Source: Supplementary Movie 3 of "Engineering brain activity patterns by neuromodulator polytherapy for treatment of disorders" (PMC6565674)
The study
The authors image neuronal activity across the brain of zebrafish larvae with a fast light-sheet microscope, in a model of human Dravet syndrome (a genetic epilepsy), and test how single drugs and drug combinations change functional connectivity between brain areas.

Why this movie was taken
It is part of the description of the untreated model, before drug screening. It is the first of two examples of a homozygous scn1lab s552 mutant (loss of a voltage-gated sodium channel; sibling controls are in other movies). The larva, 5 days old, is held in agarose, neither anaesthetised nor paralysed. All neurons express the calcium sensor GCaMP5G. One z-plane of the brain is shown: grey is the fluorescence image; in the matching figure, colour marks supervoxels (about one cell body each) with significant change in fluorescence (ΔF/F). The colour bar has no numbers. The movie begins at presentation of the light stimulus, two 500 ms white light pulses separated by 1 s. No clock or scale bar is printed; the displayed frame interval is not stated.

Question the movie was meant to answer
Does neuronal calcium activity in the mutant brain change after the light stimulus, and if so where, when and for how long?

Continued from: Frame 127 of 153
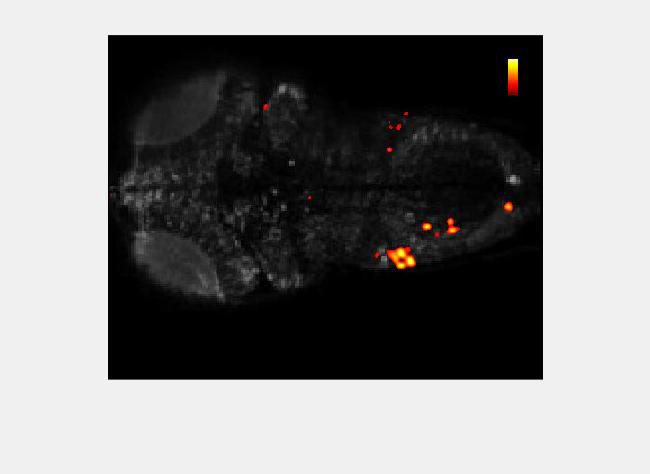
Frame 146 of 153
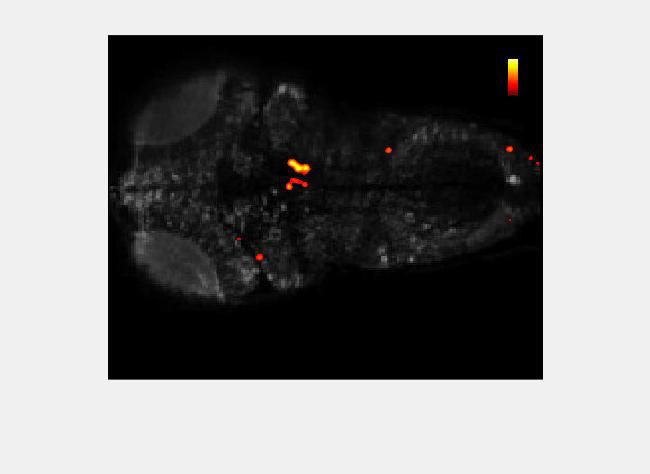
The mutant's activity shifts from the lateral hindbrain back to a small midbrain group beside the midline, on the opposite side. The hindbrain burst is short: by frame 130 one bright cell remains of its cluster, and then the group falls almost silent. More medial cells on its side peak at frame 129, flare again at 133 and 139 to 140, and are gone by 145, so their firing comes in repeated brief bouts.

The midbrain group builds more steadily, from one clear cell at frame 130 to a joined cluster at 140. It peaks at 143, when intermittently active cells nearer the midline join it, and is dimming by 146. It occupies largely the same place as the core of frames 57 to 66, so the same local ensemble has probably been recruited again. This stepwise growth fits local recurrent excitation, probably as neurons recover from earlier firing. One eye flares at 133 and is blank by 137, but the midbrain cells started before it and strengthen afterwards, so neither eye movement nor retinal drive readily explains them. The midbrain peaks as the hindbrain fades, suggesting loosely coupled local circuits rather than one spreading seizure.

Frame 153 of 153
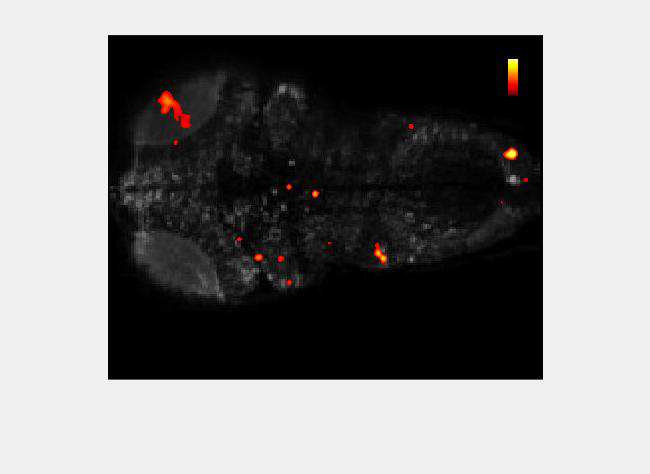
The mutant's midbrain group shuts down, and firing passes to small groups elsewhere. The midbrain cells dim at frame 147, are almost gone at 148 and do not return, so their recurrent firing has probably stopped, though the threshold may sharpen the drop. Weak spots scattered across the brain at 147 mostly vanish in one frame, failing the persistence test. By contrast, a single active cell near the spinal cord strengthens into a compact, bright cluster by 151 and holds to the end, while a lateral midbrain cell on the opposite side stays steady throughout; both are probably firing.

The lateral hindbrain focus flickers at 147 to 149, fades as outer hindbrain cells on the other side flare at 151 to 152, and relights at 153, opposite the near-spinal cluster, while one eye flares too abruptly to exclude movement. The largest bilateral burst, beginning at frame 16, could be a delayed light response, but without a baseline it could equally be spontaneous, and the changing significance of the marks hides when it ended. From frame 51, activity stays intermittent and regional, suggesting unstable local circuits that remaining inhibition probably contains.

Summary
In the larval brain, excitation recruits neurons and inhibition, synaptic depression and potassium currents normally limit them. GCaMP5G reports the resulting calcium with a lag. Larvae lacking Scn1Lab have fewer inhibitory and more excitatory postsynaptic sites and show calcium events matching ictal-like discharges (PMC6829503), so weakened inhibition is a reasonable background. The frame interval is unstated, so times are frames, and regions are named by position in one plane.

The mutant begins with sparse, lopsided firing (frame 1) and falls almost silent by frames 13 to 14. At frame 16 a synchronous bilateral burst recruits about 50 groups in the midbrain midline, lateral hindbrain and farther back. It thins from frame 18, with some hindbrain groups refiring. Marks then fade out by frame 50 and return together at 51, but they turn translucent while keeping the hue of large ΔF/F, so this gap is probably largely in the display. A midbrain core builds (51 to 63), breaks up by 74 and is recruited again at 140 to 146. Lateral hindbrain and near-spinal groups take brief turns. The lateral tectum is mostly quiet. Abrupt eye patches, and many weak spots that vanish with them, probably include movement; the unchanging background image cannot test this.

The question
Partly. Neuronal calcium activity clearly changes. The largest change is the bilateral burst in midbrain, hindbrain and some forebrain cells, beginning at frame 16 and still strong at 18. Its end cannot be timed, because the marks' significance seems to change after the burst. Smaller regional episodes continue to frame 153, such as the midbrain core at 57.

The movie does not show that light caused this. It has no pre-stimulus baseline or repeated trials, and the tectum stays mostly quiet. The second mutant has a very similar burst at frame 14. One sibling has a large eye, midbrain and hindbrain event at frame 15, so the shared timing hints at a common trigger; the other sibling has none then. More than 30 groups behind the eyes are marked together for 14 frames here and longer in the second mutant, but for at most one frame in either sibling. That supports a wider, seizure-like response in mutants, although two larvae each are few and the sibling sequences partly repeat themselves. Duration in seconds cannot be given. Eye and nearby forebrain signals are the least secure; siblings show eye patches too.

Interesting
1. Neurons in one outer hindbrain region fire repeatedly (frames 6, 16, 31, 73, 83, 91, 99, 127, 148, 153), often with both eyes blank, and the opposite side often joins within two frames (83, 93, 99, 125). In wild-type larvae a hindbrain oscillator that paces saccades alternates between sides (PMC5608914); here the sides often flare close together. It could be an unstable local circuit or a normal motor group. I am fairly sure of the recurrence, unsure of the cause. Atlas registration, longer recordings in mutants and siblings, and local ablation would test this.

2. The quiet after the burst (frames 34 to 50) looks like refractoriness, but it is probably mostly a loss of statistical significance: midbrain marks lose opacity with top-of-scale hue, and full opacity returns at frame 51. The second mutant's marks also turn partly translucent after its burst and recover by frame 46, while sibling marks stay opaque. A reference period inflated by the burst is my guess. Raw fluorescence traces with a fixed baseline would show whether the neurons fell silent or kept firing.

3. An eye signal appears at frame 15, one frame before the bilateral burst, and eye patches later return to nearly the same shapes (16 and 24, 18 and 28), as expected if the eyes revisit set positions. The burst may accompany eye movement or attempted swimming. Movement in the patches is likely; the motor link is a guess. Eye and tail tracking, or fictive motor recording in paralysed larvae with a calcium-insensitive reference fluorophore, would separate these.

